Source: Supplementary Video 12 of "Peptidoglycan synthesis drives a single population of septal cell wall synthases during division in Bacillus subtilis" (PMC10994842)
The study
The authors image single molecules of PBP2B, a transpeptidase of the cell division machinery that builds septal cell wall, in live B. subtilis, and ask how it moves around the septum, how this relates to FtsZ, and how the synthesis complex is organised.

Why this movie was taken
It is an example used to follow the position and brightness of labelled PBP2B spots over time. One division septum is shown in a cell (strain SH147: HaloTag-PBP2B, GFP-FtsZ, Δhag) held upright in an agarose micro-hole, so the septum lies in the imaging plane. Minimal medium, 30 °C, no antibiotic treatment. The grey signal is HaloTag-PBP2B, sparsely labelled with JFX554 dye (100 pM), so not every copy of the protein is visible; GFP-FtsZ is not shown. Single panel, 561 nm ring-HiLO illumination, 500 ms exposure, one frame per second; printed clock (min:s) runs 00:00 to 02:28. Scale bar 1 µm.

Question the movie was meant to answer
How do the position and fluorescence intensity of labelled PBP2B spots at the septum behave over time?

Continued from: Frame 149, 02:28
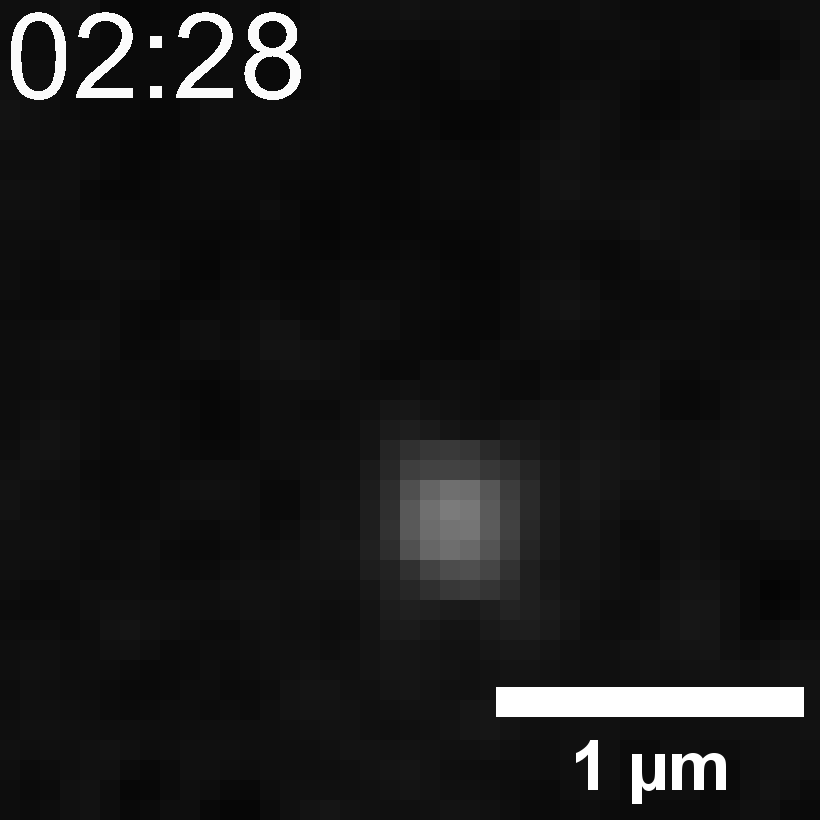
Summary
B. subtilis divides by building a cross-wall inward. FtsZ filaments organise the machinery beneath the membrane, while PBP2B crosslinks new wall outside it, working with FtsW. Here a sparse sample of PBP2B is held at one septum as compact spots, unlike freely diffusing molecules.

Several labelled populations occupied the ring at 00:00, and all but one disappeared by 00:04; the brightest fell from about two labelled copies to one and survived. It crept about 0.11 µm along the ring by 00:13 and vanished at 00:14. After a dark spell, a new population appeared by 00:31 and moved along the ring the opposite way, about 0.27 µm between 00:34 and 01:28, with pauses. A second joined nearby around 00:59 and crept the same way, about 0.16 µm by 01:32. The older population doubled in brightness at 01:15, kept moving, then lost its signal across 01:29–01:30; its neighbour vanished by 01:33. Two more spots became clear at 02:12. One was lost at 02:17, and the other crept slowly to the end at 02:28. Labelled PBP2B thus came and went, by exchange, dye photophysics or focus changes, while unlabelled copies stayed invisible.

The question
The movie answers this largely, for one septum. PBP2B spots stay compact and creep along the ring at roughly 4–12 nm/s, with near-pauses. This is slower than B. subtilis FtsZ treadmilling, about 28 nm/s in constricting rings [PMC8079713], and similar to the 9 nm/s of actively synthesising septal synthases in E. coli [PMC9525312]. The best evidence for movement is the pair from 01:02 to 01:23: first the newcomer moved while the older spot stood still, then the reverse, which neither drift nor rotation of the cell explains. The first long track also ran the opposite way round from the later ones. In the study's companion movie of a penicillin G-treated septum, two spots moved at about 0.5 nm/s over 70 s, so such creep is not an inevitable stage drift. Single-spot tracks here could still include some drift. Visible times range from a few seconds to about 58 s, and many are lower limits.

Intensity is mostly a plateau with abrupt changes: a halving by 00:03, single-step losses at 00:14, 01:33 and 02:17, a doubling at 01:15 and a loss across 01:29–01:30. This suggests one or two labelled copies per spot. Bleaching cannot be separated from release, and FtsZ's role was not visible.

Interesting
1. Two copies may share one moving complex. The older population doubled at 01:15, then advanced about 85 nm in 13 s without the spot broadening, and lost everything within about a second. The brightest starting spot also halved, and its remaining copy kept creeping. Confidence is moderate, because two nearby molecules could bleach by chance and the distance is short. Two-colour labelling could test whether copies arrive, move and leave together.

2. PBP2B may return to, or persist unseen at, the same site. One spot at 02:12 lies within about 20 nm of where a molecule vanished 39 s earlier, so it may be the same copy after a long dark state or focus loss, or a new one at a favoured site. After 00:04, clear spots stay on about half of the ring. Confidence is low, since tilt or chance would also do it. Mapping many septa alongside FtsZ and pulse-labelled new wall would help.

3. Separate sites may appear together. Two spots 0.45 µm apart brightened across 02:11–02:12, then lost label independently. Refocusing is at least as likely as coordinated capture. Recording the GFP-FtsZ channel or fiducial beads simultaneously would distinguish these.

